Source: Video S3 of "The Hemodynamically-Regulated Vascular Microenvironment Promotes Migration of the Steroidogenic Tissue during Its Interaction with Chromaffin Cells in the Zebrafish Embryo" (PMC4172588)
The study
The authors alter blood flow in zebrafish embryos with drugs or antisense morpholinos and examine the interrenal gland, the fish counterpart of the adrenal gland, and its nearby vessels and matrix.

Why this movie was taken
It checks the circulation in a 36-hpf embryo treated with 2 mM 2,3-butanedione monoxime (2,3-BDM), a drug that acts on myofibrillar ATPase and heart muscle force. It is the lower of two doses; companion videos show a 6 mM embryo and an untreated wild-type embryo. The caption says the posterior cardinal vein is filmed, but no label marks it in the frames. Single panel, light microscopy (stereomicroscope with eyepiece camera), with no fluorescent marker described; anterior is to the left. The genotype of this embryo and the time between adding the drug and filming are not stated. No clock or scale bar is visible; frame interval and scale are unknown.

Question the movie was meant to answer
What does blood flow look like in the posterior cardinal vein of an embryo given this dose?

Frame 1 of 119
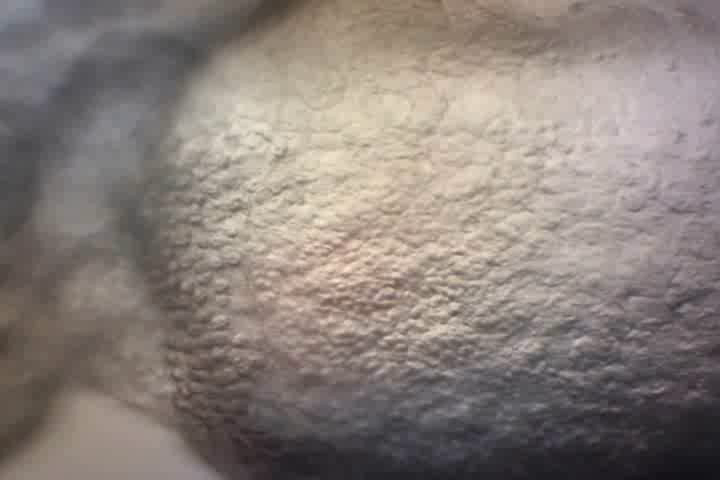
The system is the venous return of a 36-hpf embryo. The heart drives blood out through the dorsal aorta, and the posterior cardinal veins carry it forward along the trunk. At this age each drains into a common cardinal vein, a broad, thin-walled channel that spreads over the yolk and leads back to the heart. Primitive erythrocytes, already making haemoglobin, serve as natural tracers of flow. The interrenal gland develops beside the posterior cardinal vein, so its neighbouring endothelium normally experiences this flow. 2,3-BDM inhibits the myosin ATPase and weakens cross-bridge force; the test is how much venous flow the heart still sustains at 2 mM.

Here the large yolk fills most of the view, with out-of-focus head and probably pericardial tissue anterior to it and the trunk along its dorsal edge. Small, rounded bumps crowd the yolk flank. Some may be erythrocytes in the common cardinal vein, and the faint reddish patch would fit haemoglobin, but yolk granules or uneven lighting could give the same look. The posterior cardinal vein cannot be picked out with confidence; it would lie near the trunk–yolk border. A single still cannot show whether blood is moving, slowed or stopped, so later frames must separate travelling cells from stationary texture.

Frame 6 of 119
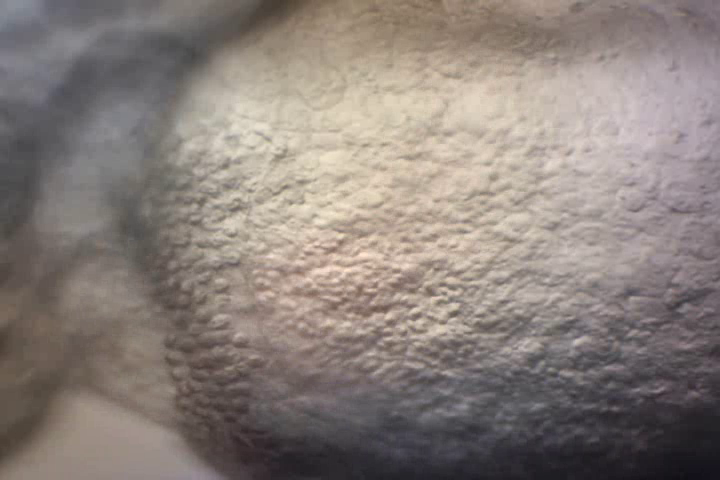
Blood cells probably already move within the common cardinal vein, so the drug-weakened heart seems to sustain some venous flow. Late in this stretch the bumps of the haemoglobin-tinted patch shift together toward the ventral, anterior side, by about a third of the spacing between neighbouring cells. The bumps nearer the trunk shift the same way by more than half a spacing. The rounded bumps along the anterior yolk margin keep the same neighbours and positions, so that population is not circulating. They are probably hatching gland cells, which lie beneath the outermost skin layer on the pericardial membrane [PMC6763433] and which my first note should have included.

The blurred pericardial tissue anterior to the yolk also changes. Mottled at the start, it becomes smoother and brighter, then partly regains its mottling as the blood shifts. A contracting heart or venous inlet would do this. The opening frames are coarsely compressed, so one such shift is suggestive rather than proof of continuing flow.

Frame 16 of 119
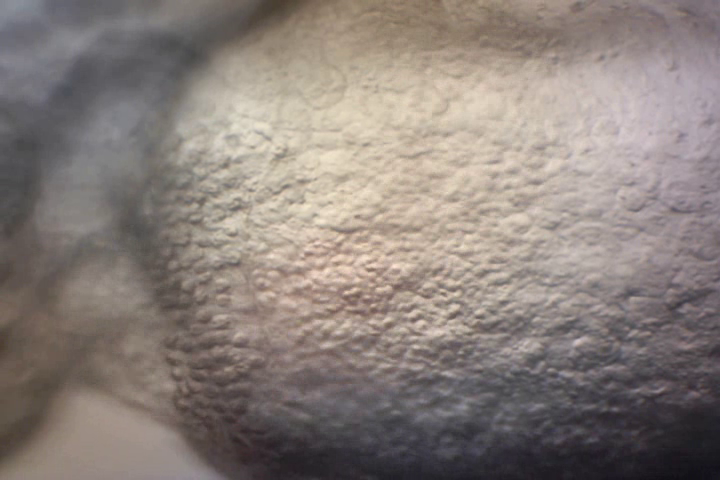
Blood moves in pulses through the common cardinal vein while the heart or venous inlet changes state beside it. The tinted bumps advance ventrally and anteriorly, stall and back up slightly, then surge forward, ending about 0.4 of a cell spacing ahead. Nearer the trunk the bumps move the same way by about one full spacing. This makes them loose erythrocytes rather than yolk texture, because the hatching-gland-like cells and the yolk posterior to the channel do not move with them.

The pericardial tissue is mottled at first. It turns smoother and brighter with a firmer ventral outline just as the blood backs up, then becomes mottled again as the blood surges. A chamber that contracts, checking inflow, and then relaxes and fills would explain this order, though the chamber cannot be identified. The 2 mM dose therefore has probably not stopped the heart. A separate posterior cardinal vein is not resolved; it would empty into this channel.

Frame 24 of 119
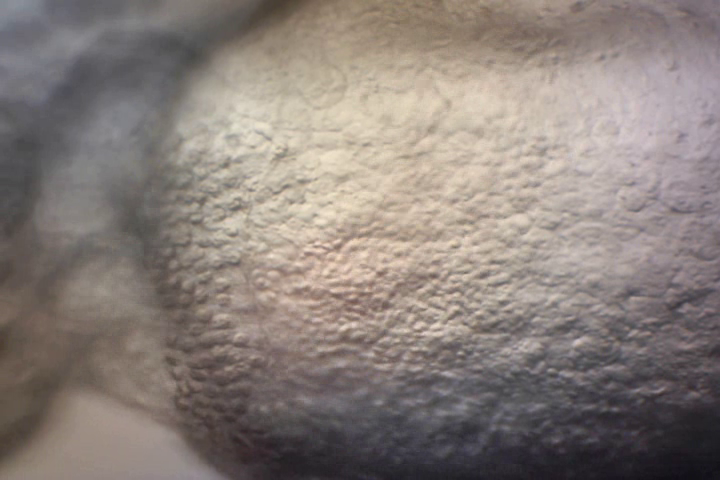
Erythrocytes keep advancing along the common cardinal vein, so the 2,3-BDM-treated heart still drives net venous return. In the haemoglobin-tinted patch, the bumps move ventrally and slightly anteriorly in every renewed picture, gaining about 0.4 of a cell spacing overall. Nearer the trunk, loose bumps descend by about 0.7 of a spacing, and small groups can be recognised from one picture to the next. The anterior border bumps and the hatching-gland-like cells keep their places, which separates flowing cells from the anchored tissue beside them.

Forward movement alternates between larger and smaller gains without clear backing up. The pericardial tissue stays mottled with only small changes, so a full contraction cycle is not seen here. Motion comes in steps because camera pictures are repeated, and these steps should not be read as heartbeats. The posterior cardinal vein itself is still unresolved, so its flow is inferred from this downstream channel.

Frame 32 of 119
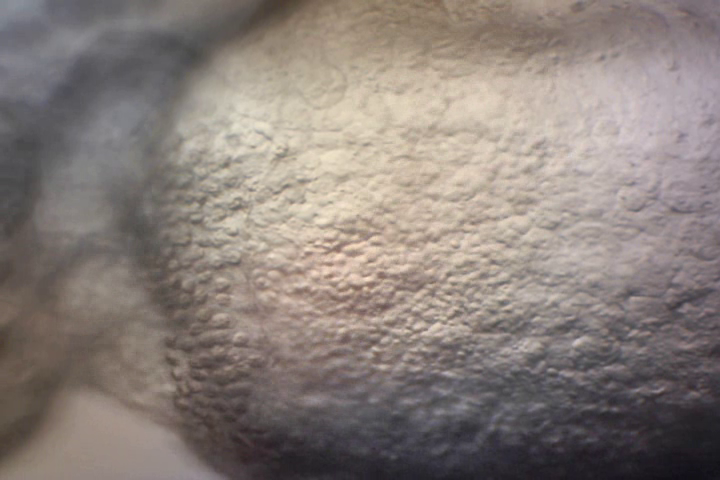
Blood cells continue down the common cardinal vein toward the heart's side of the yolk, so venous return persists under 2 mM 2,3-BDM. Near the trunk the bumps travel ventrally by nearly one cell spacing, while in the haemoglobin-tinted patch they gain only about a quarter. The stream therefore slows as it spreads into the broad ventral part of the channel. Its cells also look most crowded and reddest there, as would be expected where erythrocytes slow and pack. The new arrangement of rounder bumps late in the interval follows from this common movement, with no sign of random jostling. The hatching-gland-like rows just anterior stay put.

The shading of the blurred tissue against the anterior yolk margin varies slightly. An out-of-focus heart or venous inlet changing shape could do this, but no complete contraction cycle is read here. A separate posterior cardinal vein is still unresolved near the trunk–yolk border.

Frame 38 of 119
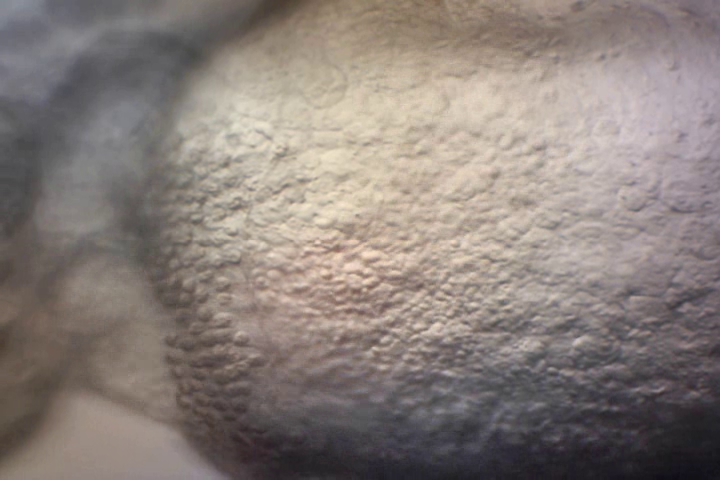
The heart, or the venous inlet beside it, is probably contracting and briefly checking the blood that enters it. In the blurred pericardial region, the mottled area against the anterior yolk margin fades, returns in nearly the same place, then gives way to smoother, brighter shading. The hatching-gland-like cells bordering it hold their rows, so whole-embryo drift is a poor explanation. Too few phases are seen to give a rate, and force cannot be judged from shading.

In the common cardinal vein, erythrocytes near the trunk travel ventrally by about 0.8 of a cell spacing. Those in the haemoglobin-tinted patch gain only about 0.2, then stop or slip back slightly when the pericardium reaches its smooth state. In the softer, streaky relief ventral to the patch, the bumps also slip back at that moment. Resistance at a contracting inlet would be felt first by the nearest cells, which fits. Net flow is still forward; the posterior cardinal vein remains unresolved.

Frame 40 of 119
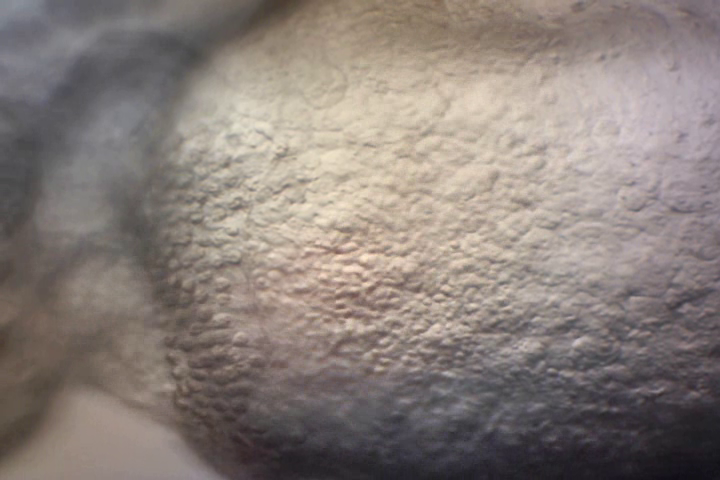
The heart or venous inlet probably relaxes and fills, drawing a surge of blood down the common cardinal vein. In a single step, the smooth pericardial tissue becomes mottled and slightly redder against the anterior yolk margin, and its ventral outline softens. The added redness would fit haemoglobin-bearing cells entering the space. The adjoining hatching-gland-like cells keep their positions, including the prominent bump at their posterior border, so the change is local.

In the same step, the bumps of the haemoglobin-tinted patch jump ventrally and anteriorly by about a third of a cell spacing, and those near the trunk by about half. The streaky relief ventral to the patch moves anteriorly, toward the heart. Forward flow resuming together with chamber filling supports coupling between heart and vein, though this step alone cannot show which change came first. The beat rate is unknown, and the posterior cardinal vein is not seen separately.

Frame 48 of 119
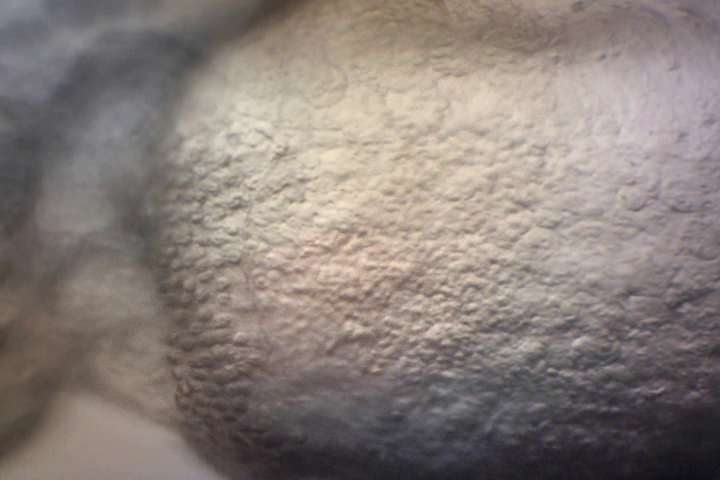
The heart or venous inlet cycles, and blood in the common cardinal vein moves in pulses with it. The pericardial tissue passes from mottled to smooth and bright, back to mottled, then to smooth again. The neighbouring hatching-gland-like cells keep their rows, so embryo drift is unlikely. Repetition of the same two states makes rhythmic contraction more convincing than the single changes I noted before, though sparse sampling gives no rate.

The erythrocytes of the haemoglobin-tinted patch stand almost still as the smooth state arrives. They surge ventrally and anteriorly by about a quarter of a cell spacing when mottling and redness return, then stall with the next smooth state. Near the trunk the cells gain about 0.8 of a spacing over the interval. This order would fit inflow while the chamber relaxes and a check on inflow while it contracts. Some frames join the upper part of one camera picture to the lower part of another, so exact timing between trunk and heart should not be read from them.

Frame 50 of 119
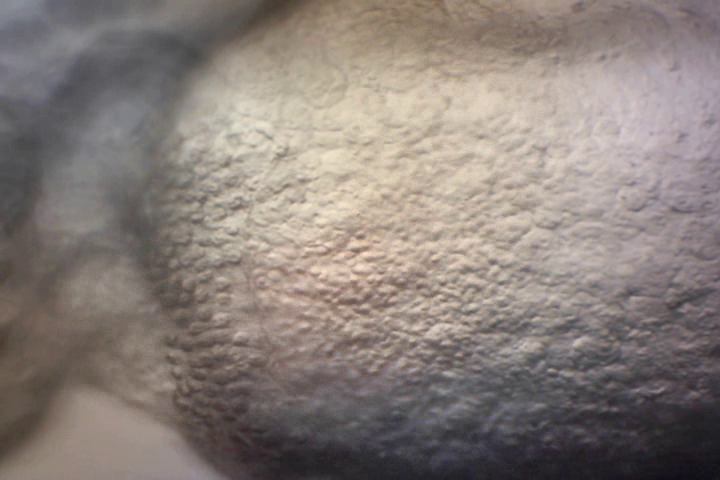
The heart or venous inlet probably relaxes and refills, and venous blood surges forward again under 2 mM 2,3-BDM. The blurred pericardial tissue regains its mottled state against the anterior yolk margin, becomes slightly redder, and its ventral outline softens. The hatching-gland-like cells, including the prominent posterior bump, hold position, so drift of the embryo does not explain it.

In the haemoglobin-tinted patch, the bumps move ventrally and anteriorly by about 0.3 of a cell spacing, and those near the trunk by nearly 0.6. The same pairing of pericardial change with a forward surge has appeared before, so pulsed venous inflow is better supported than chance coincidence. The newly distinct bumps are displaced and regrouped erythrocytes. A small group of bumps at the patch's anterior edge stays put, so not every rounded cell there is circulating. Beat rate is unknown, and the posterior cardinal vein itself remains unresolved.

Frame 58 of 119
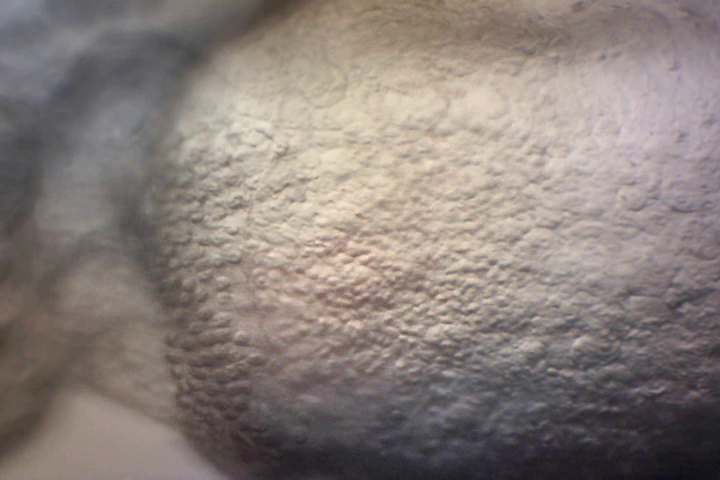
The heart or venous inlet probably completes a contraction and refills, and blood in the common cardinal vein follows it. The pericardial tissue holds its mottled state, turns smooth with a firm ventral outline, then regains mottling against the yolk. Later, its ventral part smooths again. The hatching-gland-like cells hold their rows.

The erythrocytes of the haemoglobin-tinted patch slip back very slightly as the pericardium turns smooth, then surge ventrally and anteriorly by about a third of a cell spacing as mottling returns. Near the trunk, cells advance by about 0.8 of a spacing over the interval. The return of distinct bumps therefore coincides with the return of the mottled state and supports the link between heart and flow. The final ventral smoothing occurs without any change in the patch because only the ventral part of that camera picture was renewed, so it does not count against the link. The few rounded cells at the patch's anterior edge remain fixed. Beat rate and posterior cardinal vein flow are unresolved.

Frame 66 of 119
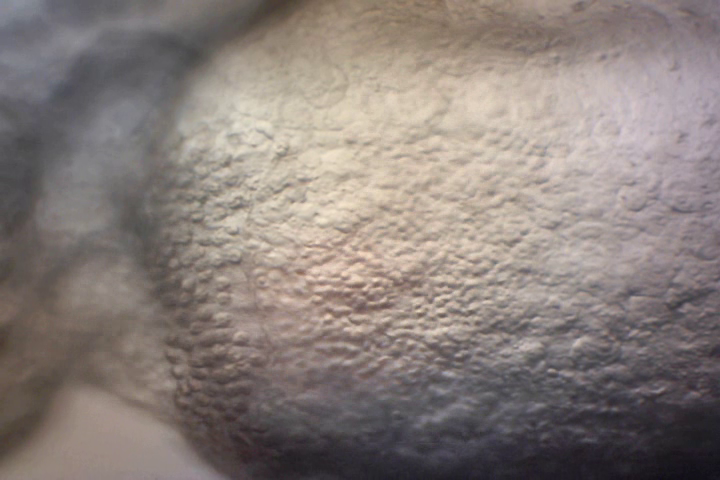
The heart or venous inlet probably contracts again and then refills, under 2 mM 2,3-BDM. The pericardial tissue becomes brighter with a firm ventral outline, holds this state, then turns mottled and redder beside the ventral yolk margin at the end. The adjoining hatching-gland-like cells keep their rows.

The erythrocytes of the haemoglobin-tinted patch slip back slightly with the bright state, then surge ventrally and anteriorly as mottling returns, for a net gain of about 0.3 of a cell spacing. Near the trunk, cells descend by about one full spacing. Crisp, rounded bumps also stand out well posterior to the tint and move the same way, so the channel is wider than the red patch. Blood probably looks reddish only where cells are densest or the layer is deepest. The few anterior-edge cells remain fixed. Flow is therefore net forward with brief checks; rate is unknown, and the posterior cardinal vein is not resolved.

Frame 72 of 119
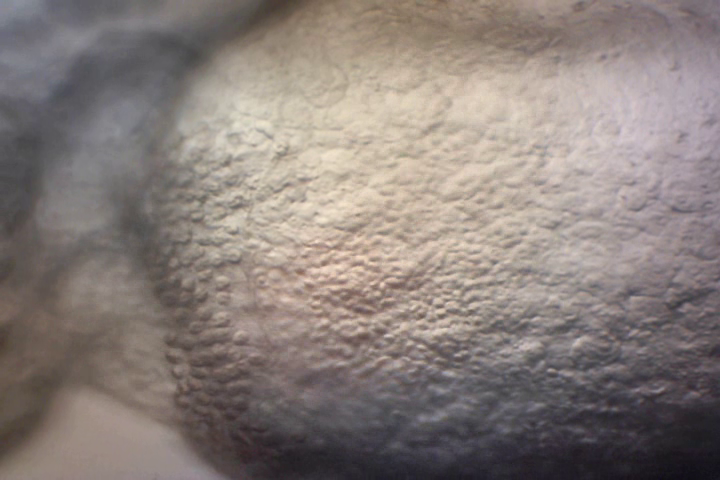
Blood cells continue forward within the common cardinal vein, so venous return persists under 2 mM 2,3-BDM. Most of the movement comes in one surge at the end. The haemoglobin-tinted bumps move ventrally and anteriorly by about a third of a cell spacing, and those nearer the trunk by about 0.7. Bumps posterior to the tint travel in the same direction, so they too belong to the stream, which weakens the yolk-texture explanation for them and supports a channel wider than the tint.

The hatching-gland-like cells keep their rows, as do the few rounded cells at the patch's anterior edge. Fine lines between them, probably borders of overlying skin cells, also stay sharp, so drift or refocusing is unlikely to explain the movement. The pericardial tissue loses some of its fine ventral texture early on, compatible with part of a contraction cycle but too subtle to show one. Rate remains unknown, and a separate posterior cardinal vein is not seen.

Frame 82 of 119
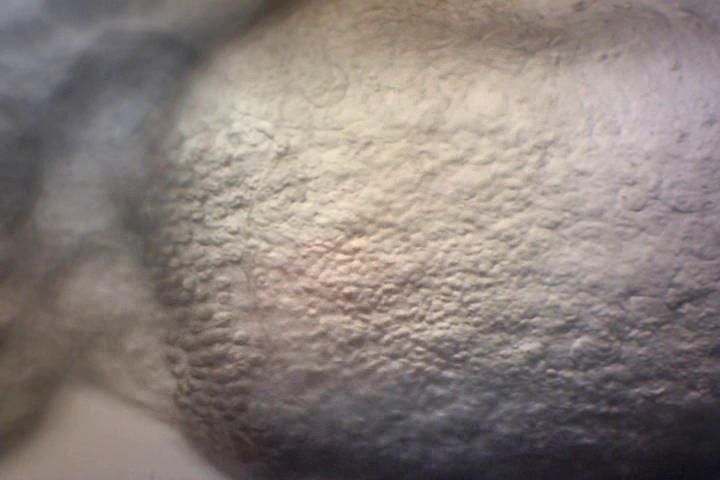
The heart or venous inlet probably runs through most of another cycle, and venous blood first advances, then backs up, then surges. The pericardial tissue keeps its mottled state at first, turns smoother and brighter late in the interval, then regains mottling and redness at the end. The hatching-gland-like cells beside it keep their rows, so the change is local.

Erythrocytes in the haemoglobin-tinted patch move ventrally and anteriorly, slip back by about a tenth of a cell spacing while the pericardium is smooth, then jump forward by more than a third as it becomes mottled. The net gain is about half a spacing, against nearly one near the trunk. Brief backflow from a contracting inlet into a wide, compliant vein would fit, but these frames do not show the inlet wall. The changing clusters of bumps follow from this movement, while the tint hardly changes. The few anterior-edge cells remain fixed. Rate and posterior cardinal vein flow remain unresolved.

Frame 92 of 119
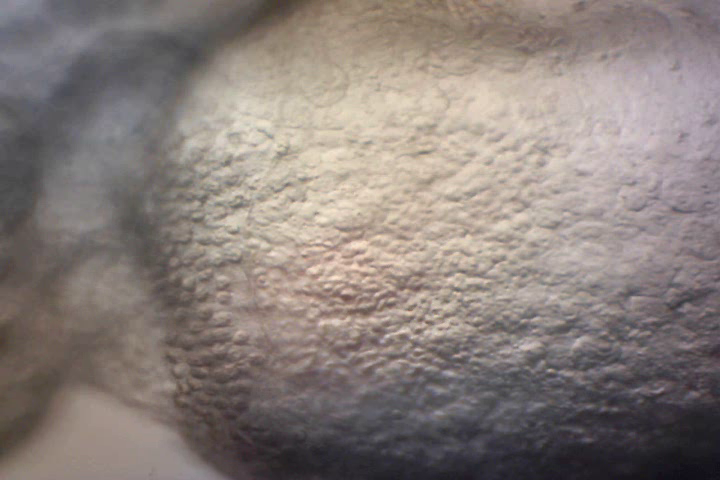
The heart or venous inlet probably completes another cycle, again with a backward slip and a forward surge of venous blood. The pericardial tissue loses its mottled area against the ventral yolk margin, holds a smooth, brighter form, then regains mottling and redness late in the interval. Compression blocks roughen the last change, but the return matches earlier states, and the adjoining hatching-gland-like cells keep their rows.

As the pericardium turns smooth, erythrocytes of the haemoglobin-tinted patch back up by about 0.15 of a cell spacing. They then jump ventrally and anteriorly by a third of a spacing as mottling returns. Near the trunk, where backing up is hardly seen, cells gain almost 0.9 of a spacing. Reversal near the heart, damped farther upstream, would be expected if a contracting inlet pushes some blood back into the vein. Moving bumps continue dorsally to the trunk edge, so the channel reaches the trunk. The tint stays nearly constant. Rate and posterior cardinal vein flow remain unknown.

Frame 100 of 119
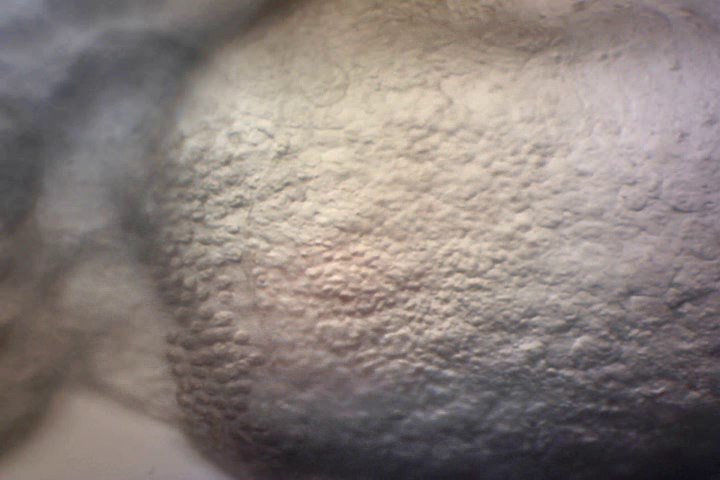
The heart or venous inlet probably moves into another contraction, and the venous stream slows in front of it. The pericardial tissue loses part of its mottling, then becomes smooth and bright with a firm, dark ventral outline. With the second change, pale, rounded bumps at the very front of the hatching-gland-like rows disappear, while the rows just behind hold their order. Pale bumps also lay at this edge in earlier mottled states, so they are more likely blood-filled inlet seen beside the yolk, or an edge reshaded by it, than cells leaving.

Erythrocytes in the haemoglobin-tinted patch advance ventrally and anteriorly early in the interval, then stall or slip back slightly as the smooth state arrives. Their net gain is about 0.15 of a cell spacing, against about 0.6 near the trunk. The few rounded cells at the patch's anterior edge remain. Net flow is forward but weak here; rate and posterior cardinal vein flow are still unknown.

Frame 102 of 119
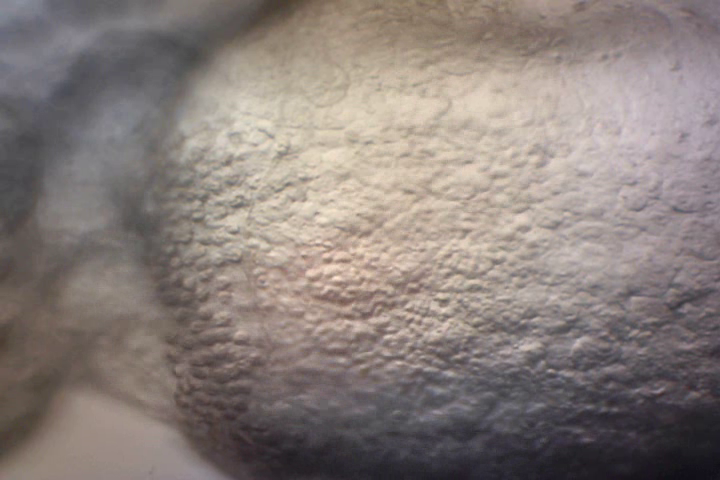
The heart or venous inlet probably relaxes and fills again, and blood surges toward it under 2 mM 2,3-BDM. Beside the ventral yolk margin, the pericardial tissue turns mottled and slightly redder, and its firm, dark outline softens. A pale, rounded bump shows again at the very front of the hatching-gland-like rows, close to where one vanished in the last interval. Its return with the pericardial change favours a refilled inlet or reversible reshading of this edge over a loose cell.

Erythrocytes in the haemoglobin-tinted patch move ventrally and anteriorly by about 0.2 of a cell spacing, and those near the trunk by more than half. The relief ventral to the patch, streaked along the embryo's long axis, shifts anteriorly, as expected of blood turning toward the heart, though softening by compression may add to the streaks. The anterior-edge cells, including one with a small dark spot, stay put. Rate and posterior cardinal vein flow remain unresolved.

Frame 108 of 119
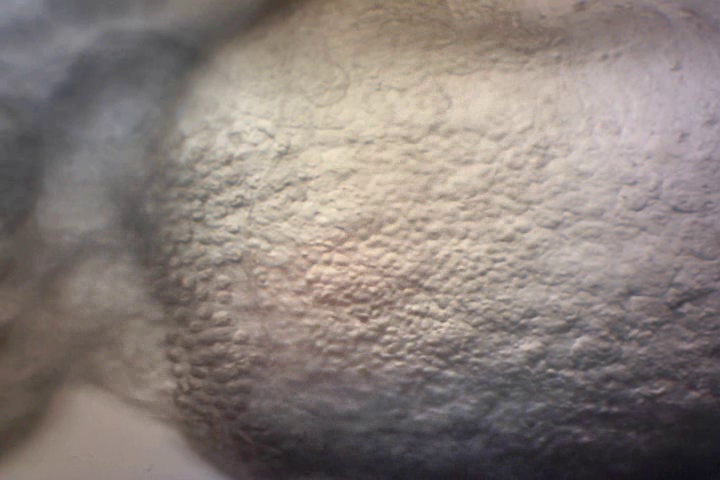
The heart or venous inlet probably passes through another phase and refills, so contraction under 2 mM 2,3-BDM still continues. Beside the ventral yolk margin, the pericardial tissue becomes smooth and bright early in the interval, partly changes back, then regains its mottled state at the end. The hatching-gland-like rows keep their order, so the change is local.

Erythrocytes in the common cardinal vein advance only slightly in the haemoglobin-tinted patch, by about 0.2 of a cell spacing in several small steps. Near the trunk they gain about 0.6, most of it in the last step, when the pericardium becomes mottled. The crisp, rounded bumps that crowd the area dorsal and posterior to the patch travel with this stream, and the plump bumps of the patch regroup as it moves. Slow passage through a broad, crowded part of the channel would explain the difference. The anterior-edge cells remain fixed. Net movement is forward; rate and a separate posterior cardinal vein stay unresolved.

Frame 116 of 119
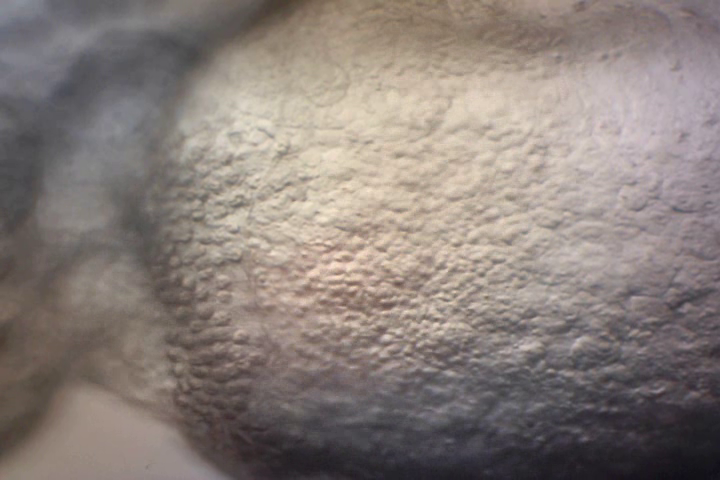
The heart or venous inlet probably completes one more cycle, so contraction and venous flow last to nearly the end of the movie. Beside the ventral yolk margin, the pericardial tissue loses its mottled area and becomes smooth, then regains the mottling over the following frames. The pale, rounded bumps at the very front of the hatching-gland-like rows vanish and reappear with it, while the rows behind keep their order. This again favours an inlet that empties and refills beside the yolk, or reversible reshading, rather than cells leaving.

Erythrocytes in the haemoglobin-tinted patch slip back slightly as the smooth state arrives, then surge twice ventrally and anteriorly, gaining about half a cell spacing. Near the trunk, they gain more than one. The few anterior-edge cells stay fixed. Blood is therefore carried forward under this dose, in pulses, even if each one moves the tinted cells by less than a cell spacing. Flow in a separate posterior cardinal vein is still unresolved.

